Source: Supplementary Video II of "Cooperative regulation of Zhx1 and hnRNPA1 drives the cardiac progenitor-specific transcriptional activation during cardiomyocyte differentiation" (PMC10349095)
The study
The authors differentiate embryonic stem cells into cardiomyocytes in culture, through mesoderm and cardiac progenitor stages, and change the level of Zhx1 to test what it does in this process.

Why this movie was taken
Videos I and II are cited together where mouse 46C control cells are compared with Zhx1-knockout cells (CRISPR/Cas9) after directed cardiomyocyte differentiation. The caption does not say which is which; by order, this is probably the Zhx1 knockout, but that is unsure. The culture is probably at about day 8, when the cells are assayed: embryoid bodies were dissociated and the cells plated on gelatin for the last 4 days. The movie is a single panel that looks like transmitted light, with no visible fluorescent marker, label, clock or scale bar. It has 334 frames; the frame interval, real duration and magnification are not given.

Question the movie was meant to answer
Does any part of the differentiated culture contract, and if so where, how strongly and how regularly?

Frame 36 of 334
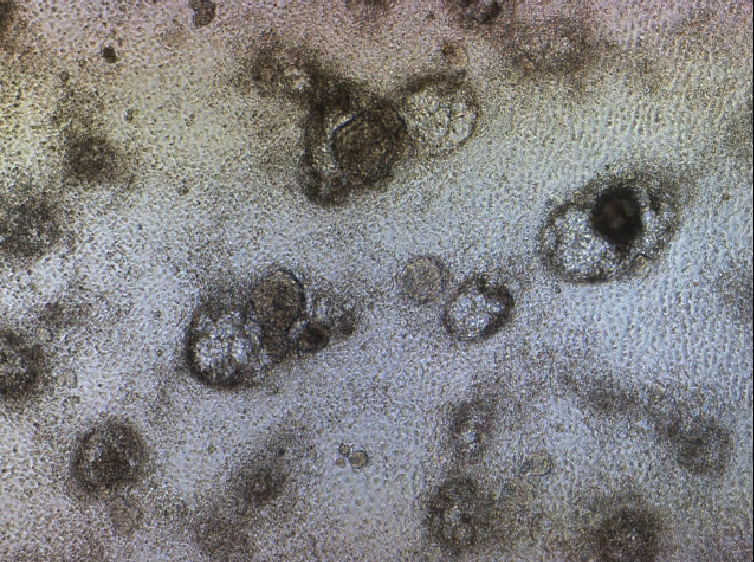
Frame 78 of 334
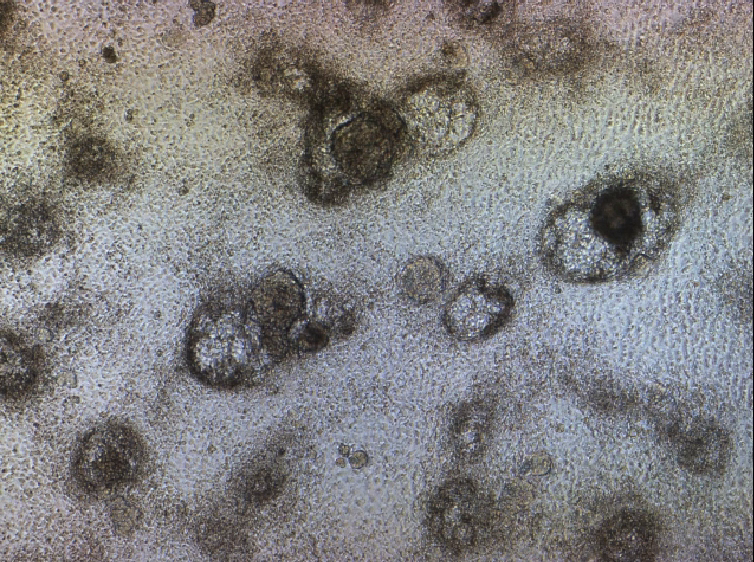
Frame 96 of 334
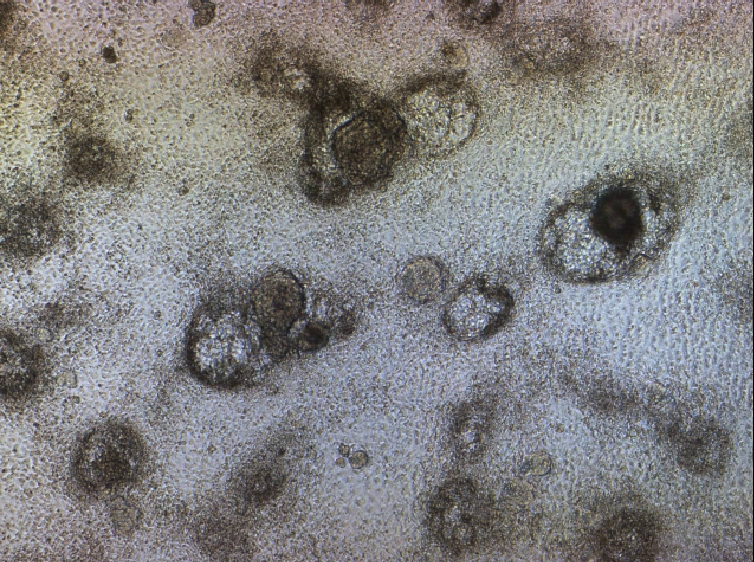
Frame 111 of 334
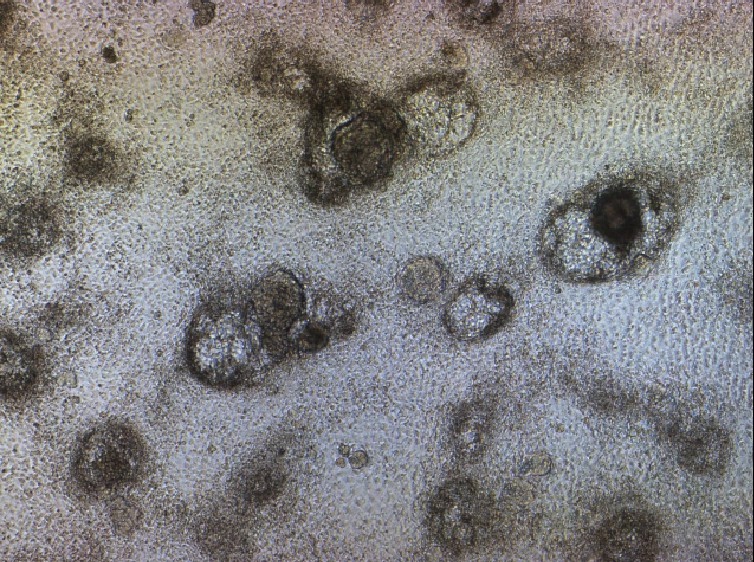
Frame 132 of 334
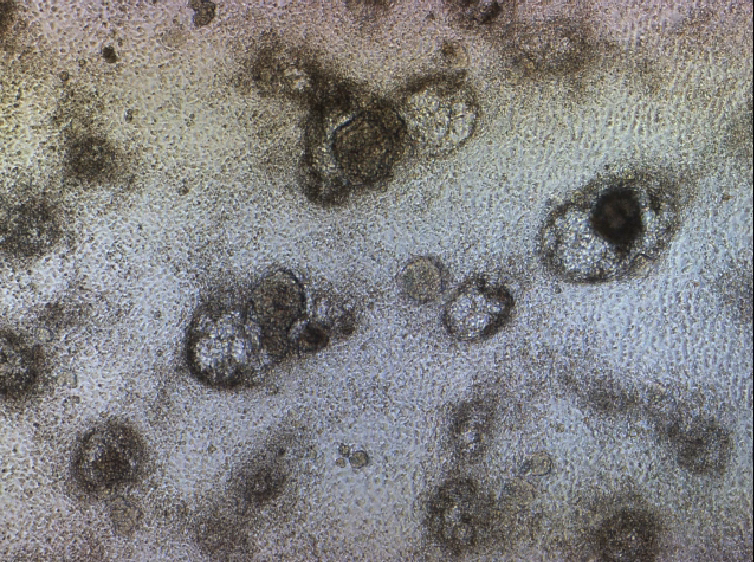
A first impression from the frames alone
Most of the apparent rhythm variability may be added by the video: beat intervals containing a freeze are about 7 frames longer in every main group. Re-sorting the onsets in my notes gives one pattern. Second cluster: intervals without a freeze are 25, 26, 26, 23, 26, 26 and 26 frames; with a freeze 34, 30, 35 and 31. Dense core: without 34, 33, 35 and 30; with 39, 39, 42 and 40. Largest mound: without 34, 30, 27, 30 and 30; with 34, 39, 40 and 40. The round neighbour shows the same direction less cleanly (35, 39, 39 against 34, 48, 54, 39). Unrelated pacemakers should not all slow in the same windows. The freezes therefore probably insert frames during which little biological time passes. This corrects my notes: the second cluster is probably close to metronomic (about 26 frames), the mound nearer 30 and the core nearer 33, and the mound's 27-40 range is mostly not biology. Onsets are known only to about four frames and I sorted them after the fact.

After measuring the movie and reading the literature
Repeated camera images make steady beating look irregular
The movie is made of slow camera images each shown for about four frames, and four of them are shown twice as long, which stretches the heartbeats they fall in and accounts for over half of the apparent irregularity in three of the seven beating spots measured.

Several separate clumps of heart-like cells beat in this culture, and the file makes most of them look irregular. In three of seven sites measured, over half of that irregularity comes from the video. The original timestamps, which would settle the cause, could not be had.

The file does not hold 334 separate camera images. Change between frames jumps and then decays, so each image is shown for about 4.3 frames. Four images, at frames 20-28, 123-132, 177-186 and 281-290, stay for 8-9 frames: one missed update each on a regular grid. Static background freezes too, and at two freezes the second cluster is held in mid-contraction, so the culture is not resting.

The reader's pattern is there. In file frames, freeze intervals exceed the usual one in 4 of 4 cases in the mound, in both parts of the second cluster and in the right-edge mass, but only 2 of 4 in the round neighbour. The pooled excess is 6.4 +/- 1.1 frames; random placement rarely matches it (P=0.0007). Counted in camera images, the excess in the main groups is +0.35 +/- 0.25 (P=0.23). Had the camera skipped an image while cells kept beating, about 0.7 fewer images would be expected; simulations disfavour that.

Not everything fits. One held image adds 4.3 frames, not 7. With three weak spots included, freeze intervals stay longer even in images (+0.87 +/- 0.31, P=0.03), one weak spot having missed beats. The simple image-clock model fits at 10% beat jitter, not at 5%. I infer rounding plus a few real long beats.

Removing only the held time lowers the interval CV from 0.146 to 0.100 in the mound, 0.146 to 0.088 and 0.110 to 0.063 in the second cluster, and 0.131 to 0.084 at the right edge; the round neighbour does not change (0.173 to 0.172), nor clearly do two weak spots. 'Metronomic' cannot be claimed more finely than one image. The reader's periods of 26, 30 and 33 frames assume the freezes are lost time. If a slightly slow camera was shown on a faster refresh grid, true mean periods are about 5% longer.

Holds recur in Videos I and V. The lengthening is only suggestive in Video I and inconclusive in Video V. Video III has similar holds, untimed; Video IV showed none at limited resolution.

The paper passages and Figs 1, 2, 3 and 6 report markers and percent beating, never beat timing. Nothing here touches its conclusions. Nearest opened paper, PMC8178324, measures the same CV without this fault. A caution for re-use, not new biology.

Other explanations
1) Camera image dropped while real time ran on (5%): predicts about 0.7 image fewer in freeze intervals; observed +0.35 to +0.87; disfavoured here, not excluded by Video I alone (predicted -0.76 +/- 0.52, observed -0.24). 2) Chance overlap of real long beats with four freezes (6%): pooled placebo P=0.0007, but only four freezes shared by all groups, sorted after the fact by the first reader; the image-count surplus shows some of this is present. 3) Real field-wide slowing or pause (<1%): background freezes and the second cluster is held in mid-contraction at 123-131 and 177-185. 4) All variability is video-made: rejected; round neighbour, low2 and bottom do not improve.

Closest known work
Nearest: PMC8178324 (opened, passages): interbeat-interval CV of cardiomyocyte clusters from video displacement; same quantity; passages read do not treat held images. PMC8886216 (opened, passages): beating-cell video analysis; notes low frame rate limits timing. PMC5789600 (opened, passages): camera rate in video pulse variability. PMC11362249 (opened, passages): webcam heart rate with varying frame rates, resampled. Uneven frame timing corrupting intervals is established knowledge; what is left is only the documentation of this fault in these particular movies.

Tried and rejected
Frames 251-254 as a fifth freeze: keyframe, normal spacing. Missed-image and file-time clocks: larger interval CV than the image clock in mound, second cluster, right edge. Thresholds 0.2-0.6: effect stable to 0.5; at 0.6 lost beats inflate errors. lowR has double-length intervals (10-11 images), probably missed beats, so its excess is unreliable. lowL, leftsm, topL unused: too few beats. Stall versus camera/refresh mismatch: cannot be separated without timestamps.

